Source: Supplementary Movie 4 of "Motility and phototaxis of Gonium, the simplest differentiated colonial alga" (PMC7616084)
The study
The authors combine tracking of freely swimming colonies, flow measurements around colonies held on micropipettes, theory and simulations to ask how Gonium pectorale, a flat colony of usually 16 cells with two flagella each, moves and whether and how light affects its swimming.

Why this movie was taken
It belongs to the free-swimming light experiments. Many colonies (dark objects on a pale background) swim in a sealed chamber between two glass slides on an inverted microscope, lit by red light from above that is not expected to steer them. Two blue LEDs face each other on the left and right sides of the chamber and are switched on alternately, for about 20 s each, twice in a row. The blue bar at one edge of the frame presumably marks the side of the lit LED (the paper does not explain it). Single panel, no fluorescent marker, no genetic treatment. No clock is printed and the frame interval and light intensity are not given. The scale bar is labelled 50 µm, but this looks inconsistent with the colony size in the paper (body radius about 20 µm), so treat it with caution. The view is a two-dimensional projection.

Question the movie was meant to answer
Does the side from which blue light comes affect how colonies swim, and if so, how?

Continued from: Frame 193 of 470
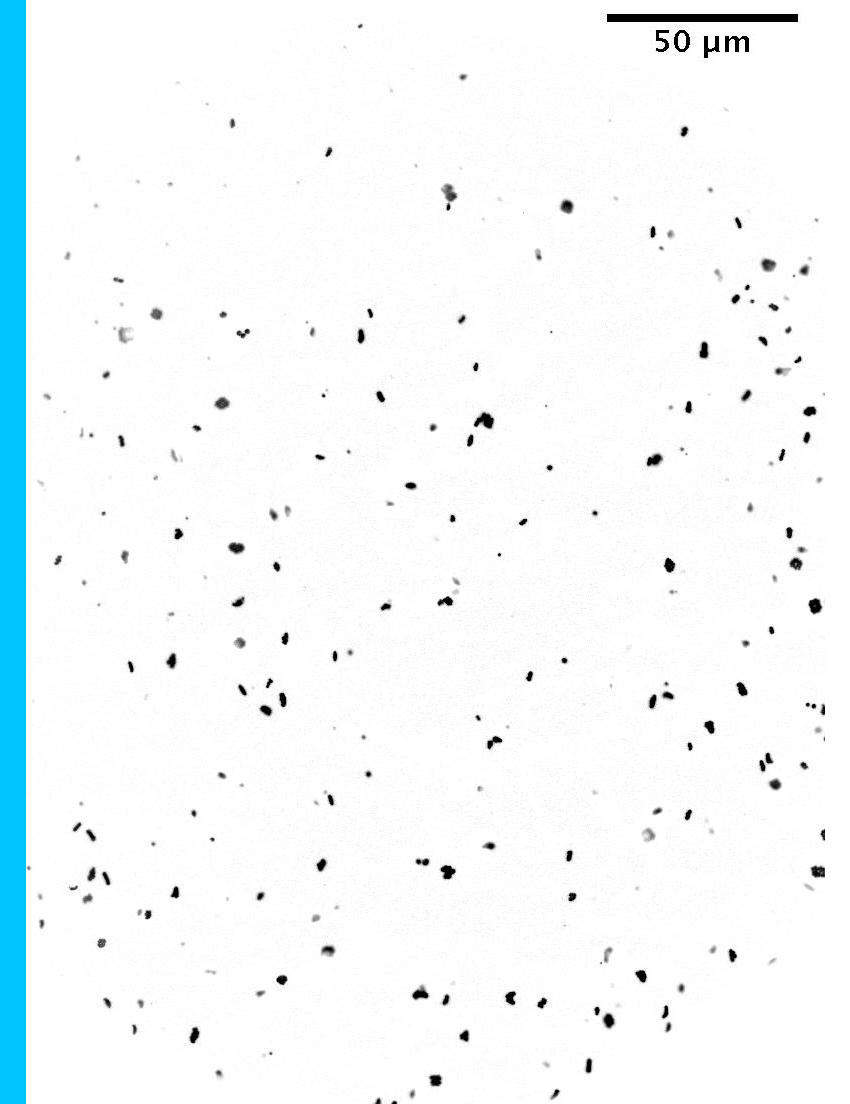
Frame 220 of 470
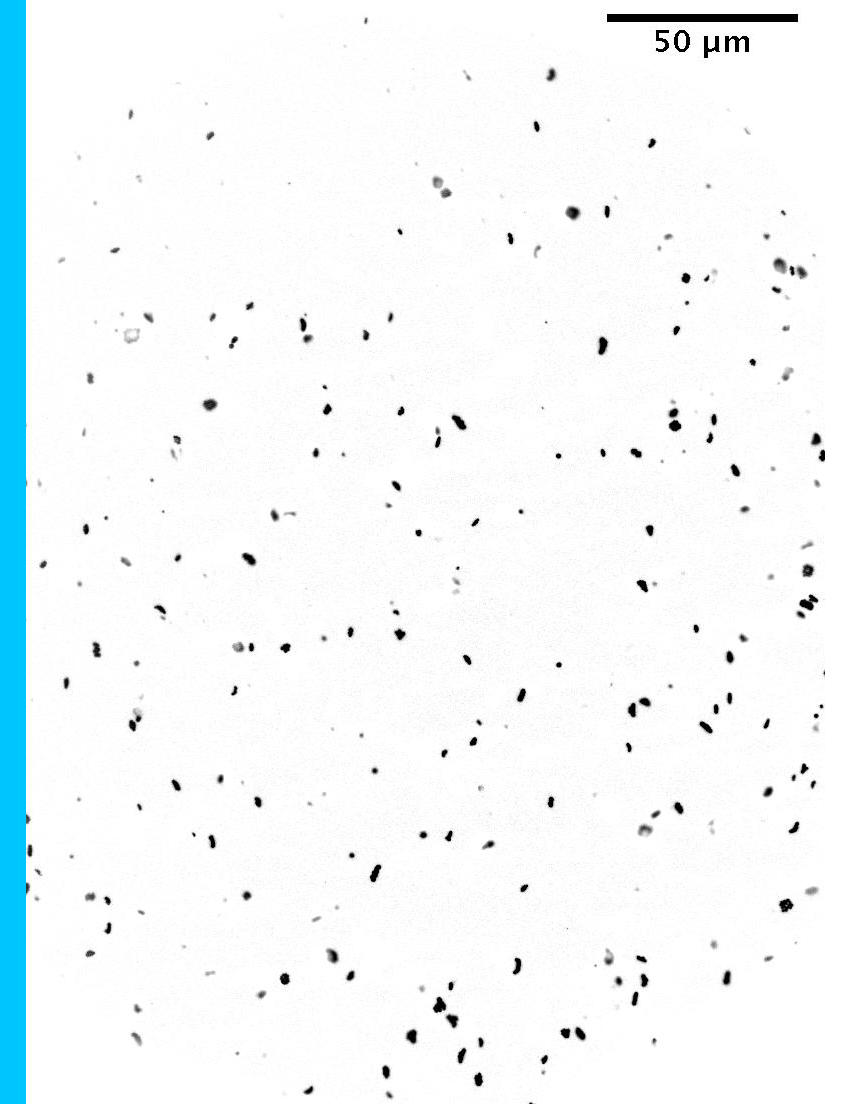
The colonies keep swimming toward the lit left LED, so their steering shows no obvious fading under steady light. Several in the lower left reach the edge nearest the LED and pass out of view.

How steadily a colony holds its axis matters far more than its size. Among the larger colonies, plates seen as upright rods, with their axes along the beam, approach the light about five times faster than plates seen face-on. A large upper-right colony stays largely edge-on and covers five or six body lengths leftward, while a large lobed plate near the centre gains one or two. Similarly, a lower-right rod runs steadily left as a plate behind it tips edge-on, face-on and edge-on again, covering about a quarter of that distance. Probably tipping spreads thrust over changing directions, although motion in depth or drag near the glass could also slow a plate.

Phototaxis remains uneven: a large plate left of centre creeps slightly right as it tilts, and one near the right edge still wobbles almost in place. Both may be hindered by the glass, or by weak or unbalanced flagellar responses.

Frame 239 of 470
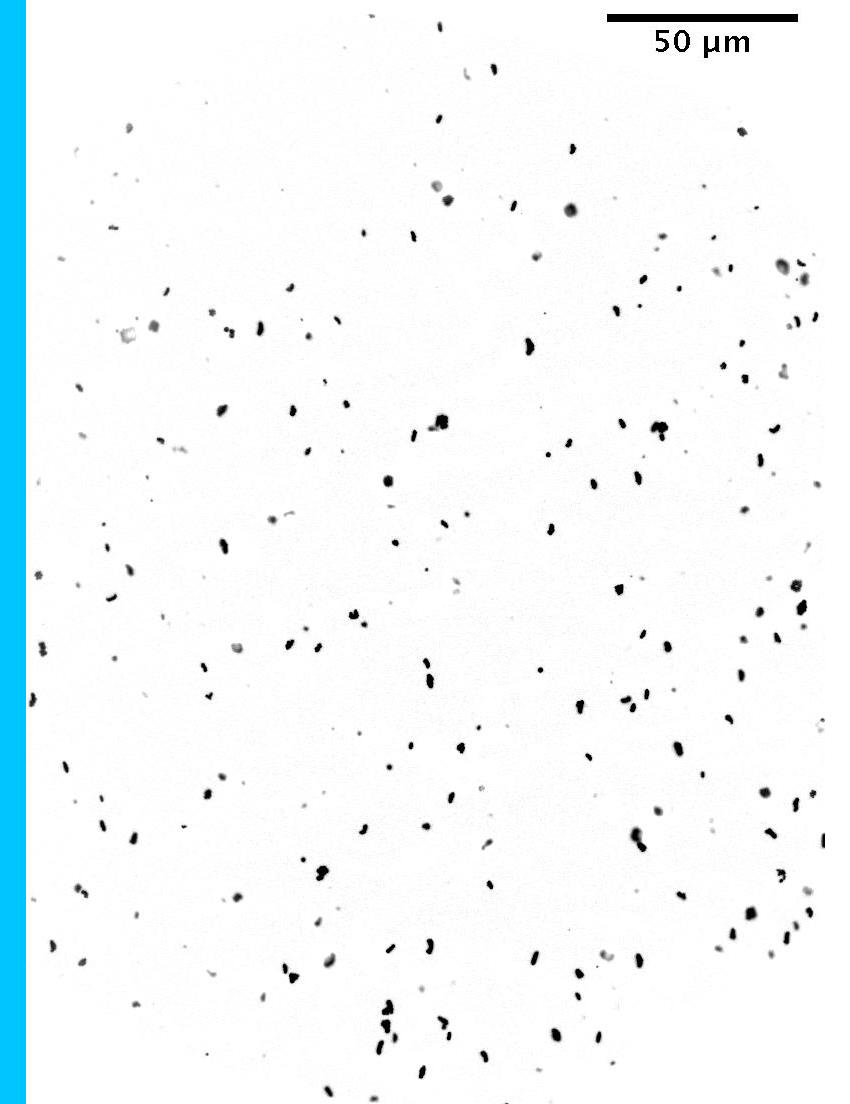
The colonies still steer toward the lit left LED, with no sign of a new turn. Those at the left margin leave view, while more appear along the lower right margin and swim in, probably returning after overshooting during the first illumination. The view therefore samples a stream, and its colony count is a poor measure of attraction.

In the lower right, a large lobed plate first seen face-on tips edge-on, gains about two body widths leftward, then broadens again, so tilt and progress remain linked. Left of centre, the large plate that had been creeping right now turns edge-on and gains one or two body widths toward the LED, so it was delayed rather than unresponsive. A paler large plate above it edges slightly right instead.

Nearer the centre, a colony swims up to a pale body, which darkens and shifts slightly as they overlap. That body probably tilted or changed depth, perhaps after contact. At least some pale objects may thus be colonies at other depths, making them weaker controls against current than I suggested; opposite-moving neighbours remain better evidence.

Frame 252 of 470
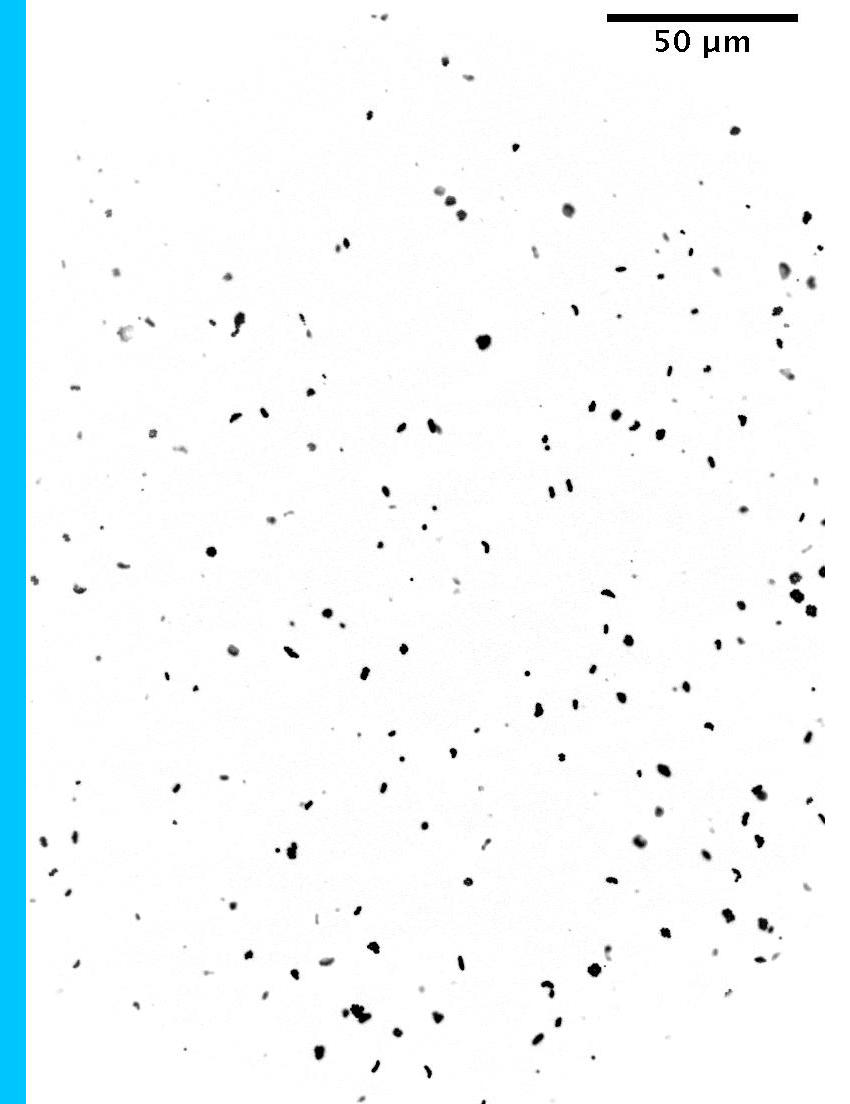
The colonies steer toward the lit left LED until about halfway through this stretch, then begin to turn together although the bar has not moved. From about frame 247 their average leftward speed falls by roughly a quarter and many runs bend off the beam. Such a shared change points to the light, so the LED probably switched shortly before the bar shows it.

Individual plates show the same thing. Near the lower margin, a colony seen edge-on advances left by about three body lengths, then within a few frames opens into a lobed, face-on plate and stops. Two or three lower-right neighbours broaden in the same few frames. Because thrust runs along the axis, each has probably begun to swing through depth, as expected if rim cells on lit and shaded sides now beat unequally. A rod just ahead stays edge-on and keeps going left, so the start of the turn varies between colonies.

Right of centre, a clump opens into a loose leftward file. Lower down, a small colony slips past a large pale plate that stays put. Neither group holds together, again favouring unequal speeds over adhesion.

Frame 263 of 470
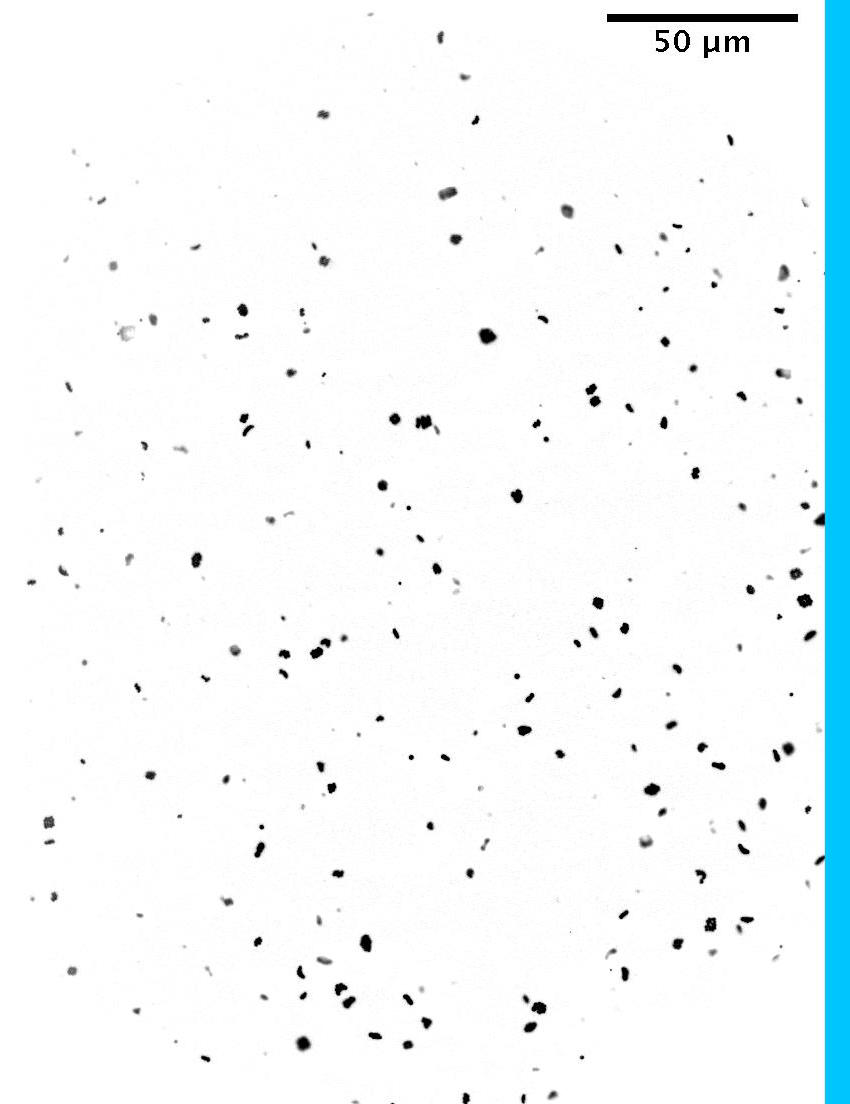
The colonies carry on their second turn, and the bar now shows the light on the right; by the end about as many travel right as left, most of the rest being caught between headings. They do not stop at once: many keep moving left, then slow while their plates swing, and sideways motion peaks midway. One below and right of centre nearly stops its leftward run within a few frames, then drifts sideways as its edge-on profile becomes parallel to the light, as expected if its axis now lies across the beam. Others broaden into lobed, face-on plates, probably turning through depth. Rim cells are probably changing their beat unequally as rotation re-exposes their eyespots, swinging the colony over a spin or two. Net motion passes through zero about 15 frames after the first deflection, roughly two and a half seconds if each period lasts 20 s.

The lobed plate that had stopped near the lower margin is already moving right, by about two body widths, narrowing edge-on as it goes. It began to open face-on as the shared turn started, so it is an early responder. Meanwhile a small rod right of centre still runs left, so responses remain staggered.

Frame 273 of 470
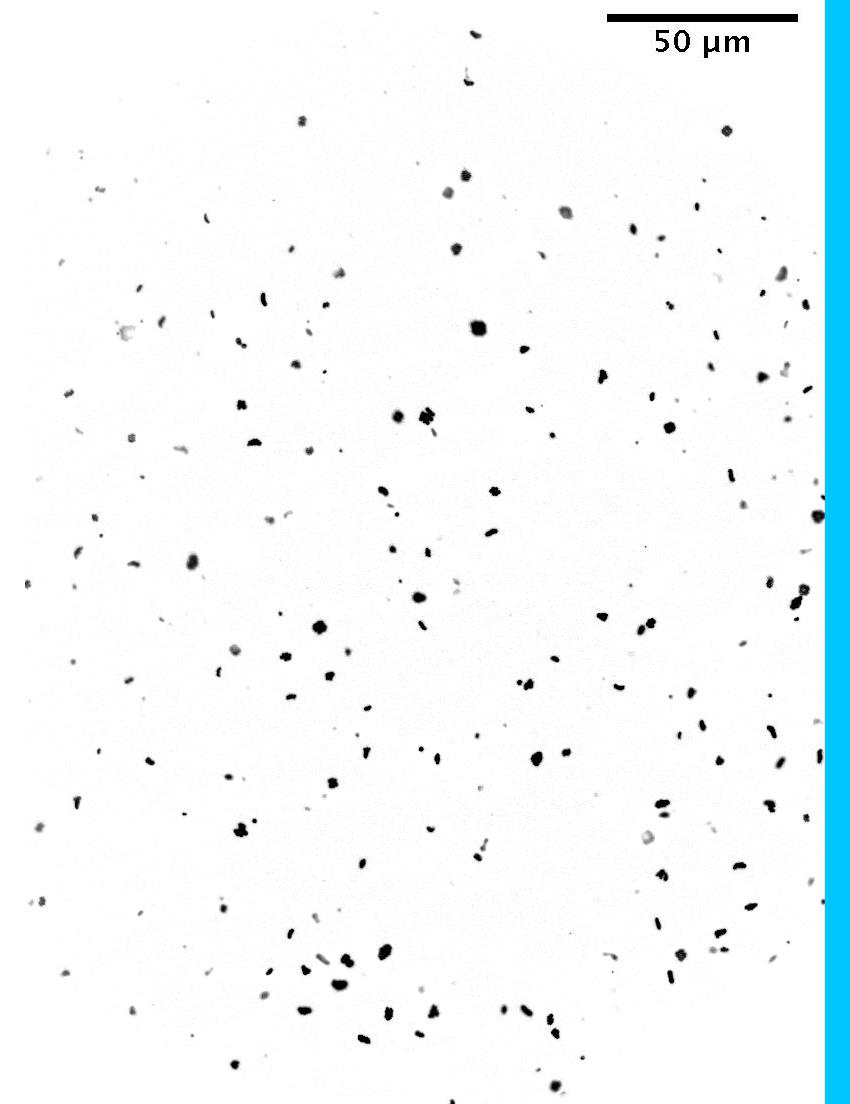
The colonies are partway through their second turn, and the first clear rightward runs now show positive phototaxis repeating. In the lower right, two rods seen edge-on with their faces toward the LED advance about three body lengths. Right of centre, a lobed plate narrows to an upright rod and covers a similar distance, so headway again comes as the axis aligns with the beam.

Others are still mid-turn. Several lie edge-on along the beam, meaning their axes point across it, and gain little ground; another broadens face-on and stalls, probably turning through depth. Left of centre, two overlapping colonies part at right angles to the beam, one up and one down. Colonies may thus swing round either way, perhaps depending on how wobble has tipped the axis when rim cells start beating unequally.

At least one lower-right colony still swims steadily left, so the lag varies even among neighbours sharing nearly the same light.

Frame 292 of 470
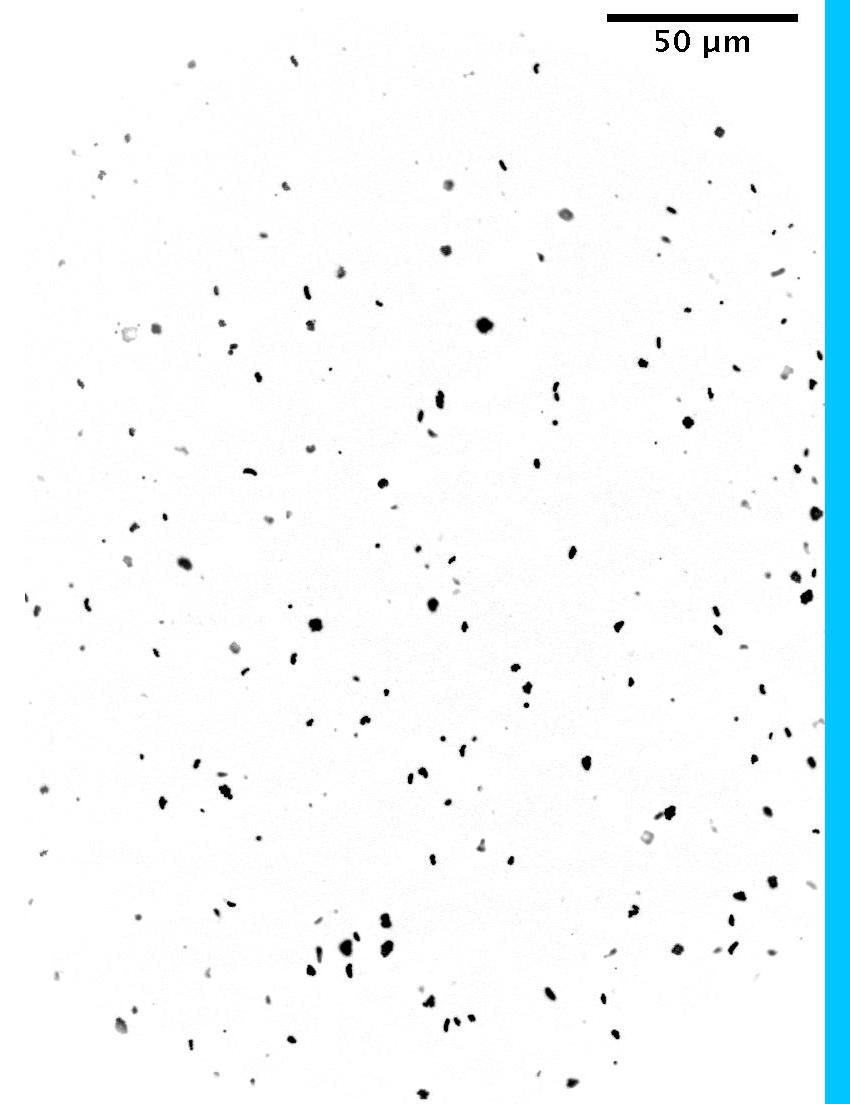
The colonies are finishing their second turn, and most that were caught across the beam now swim toward the lit right LED, so the same population has reversed twice and positive phototaxis is repeatable. One colony near the centre shows the final stage. It starts edge-on along the beam and creeps, then swings into an upright rod and roughly doubles its rightward pace, covering about five or six body lengths. Thrust along the axis thus becomes progress as the axis aligns, probably while the unequal beating of the rim cells fades.

The late responders show that lag differs between colonies rather than marking a failure to respond. A lower-right colony, probably the one noted earlier, keeps going left, curves toward the lower edge, stops and only then begins edging right. Nearby, a lobed plate opens from edge-on to face-on and stalls before creeping right, probably turning through depth. A few large face-on plates still hardly move, perhaps stuck or aimed along the viewing direction.

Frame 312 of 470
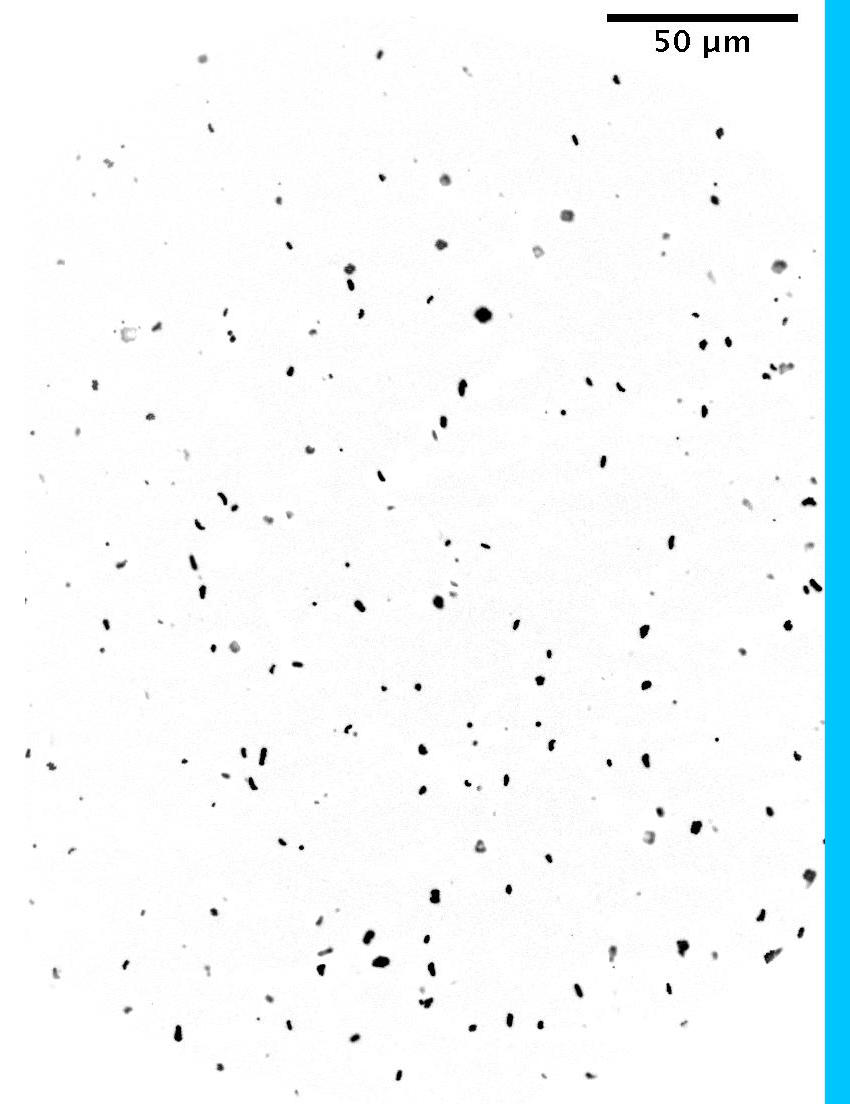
The colonies have mostly finished their second turn and now hold a rightward course toward the lit LED, so positive phototaxis again persists as steady steering. Below and right of centre, a lobed plate narrows to an upright rod and gains four or five body widths, while a smaller colony that had overlapped it falls behind.

Late turners still line up. In the lower left, a lobed plate swings edge-on along the beam, then into an upright rod with its flat face toward the light. This last swing takes only about a dozen frames, probably as unequal rim-cell beating tips its axis round within about one spin. Lower down, a crowd opens as two small colonies run right past a large plate, which edges slightly left and ends edge-on along the beam, its turn apparently unfinished.

Near the lower right, a colony catches a nearly stationary face-on plate and overlaps it, showing again how unequal speeds form temporary clumps. Two large dark plates near the centre make almost no headway, perhaps stuck or thrusting along the viewing direction.

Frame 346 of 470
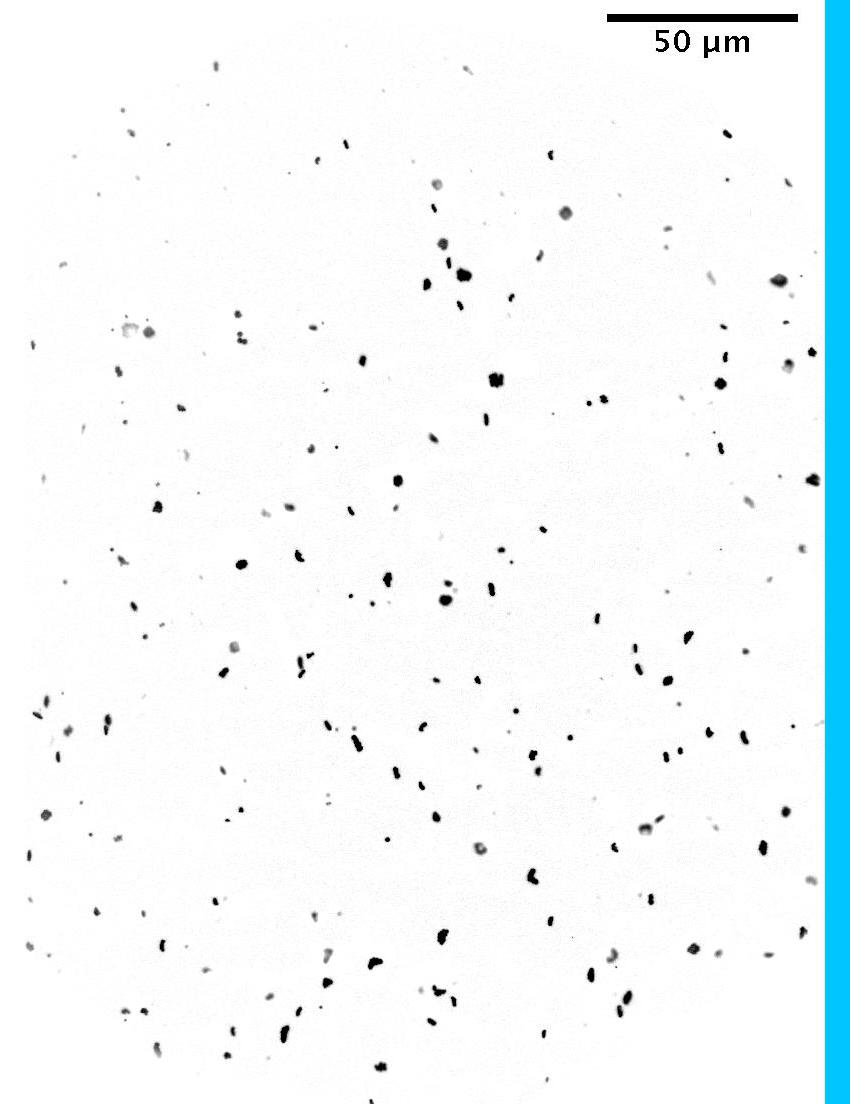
The colonies hold their course toward the lit right LED, with no sign of fading. Below the centre, a lobed plate covers five or six body lengths at a nearly constant pace. New colonies enter from the left margin, probably returning after leaving during the leftward phase.

The late turner lower down apparently completes its turn. Lying edge-on along the beam, it is touched or overlapped by another large plate, then pulls away rightward by about three body lengths, fastest just after parting; their overlap leaves identities slightly uncertain. The other plate stays put, opens face-on, and ends edge-on along the beam, so its axis probably still points across the light.

Of the two large dark plates near the centre, neither is permanently stuck. The upper drifts upward and slightly left by about two body widths while smaller colonies nearby go right. The lower turns repeatedly between edge-on and face-on and gains about two body widths toward the light, roughly half the pace of its neighbours. Unbalanced thrust or drag near the glass may be weakening their steering.

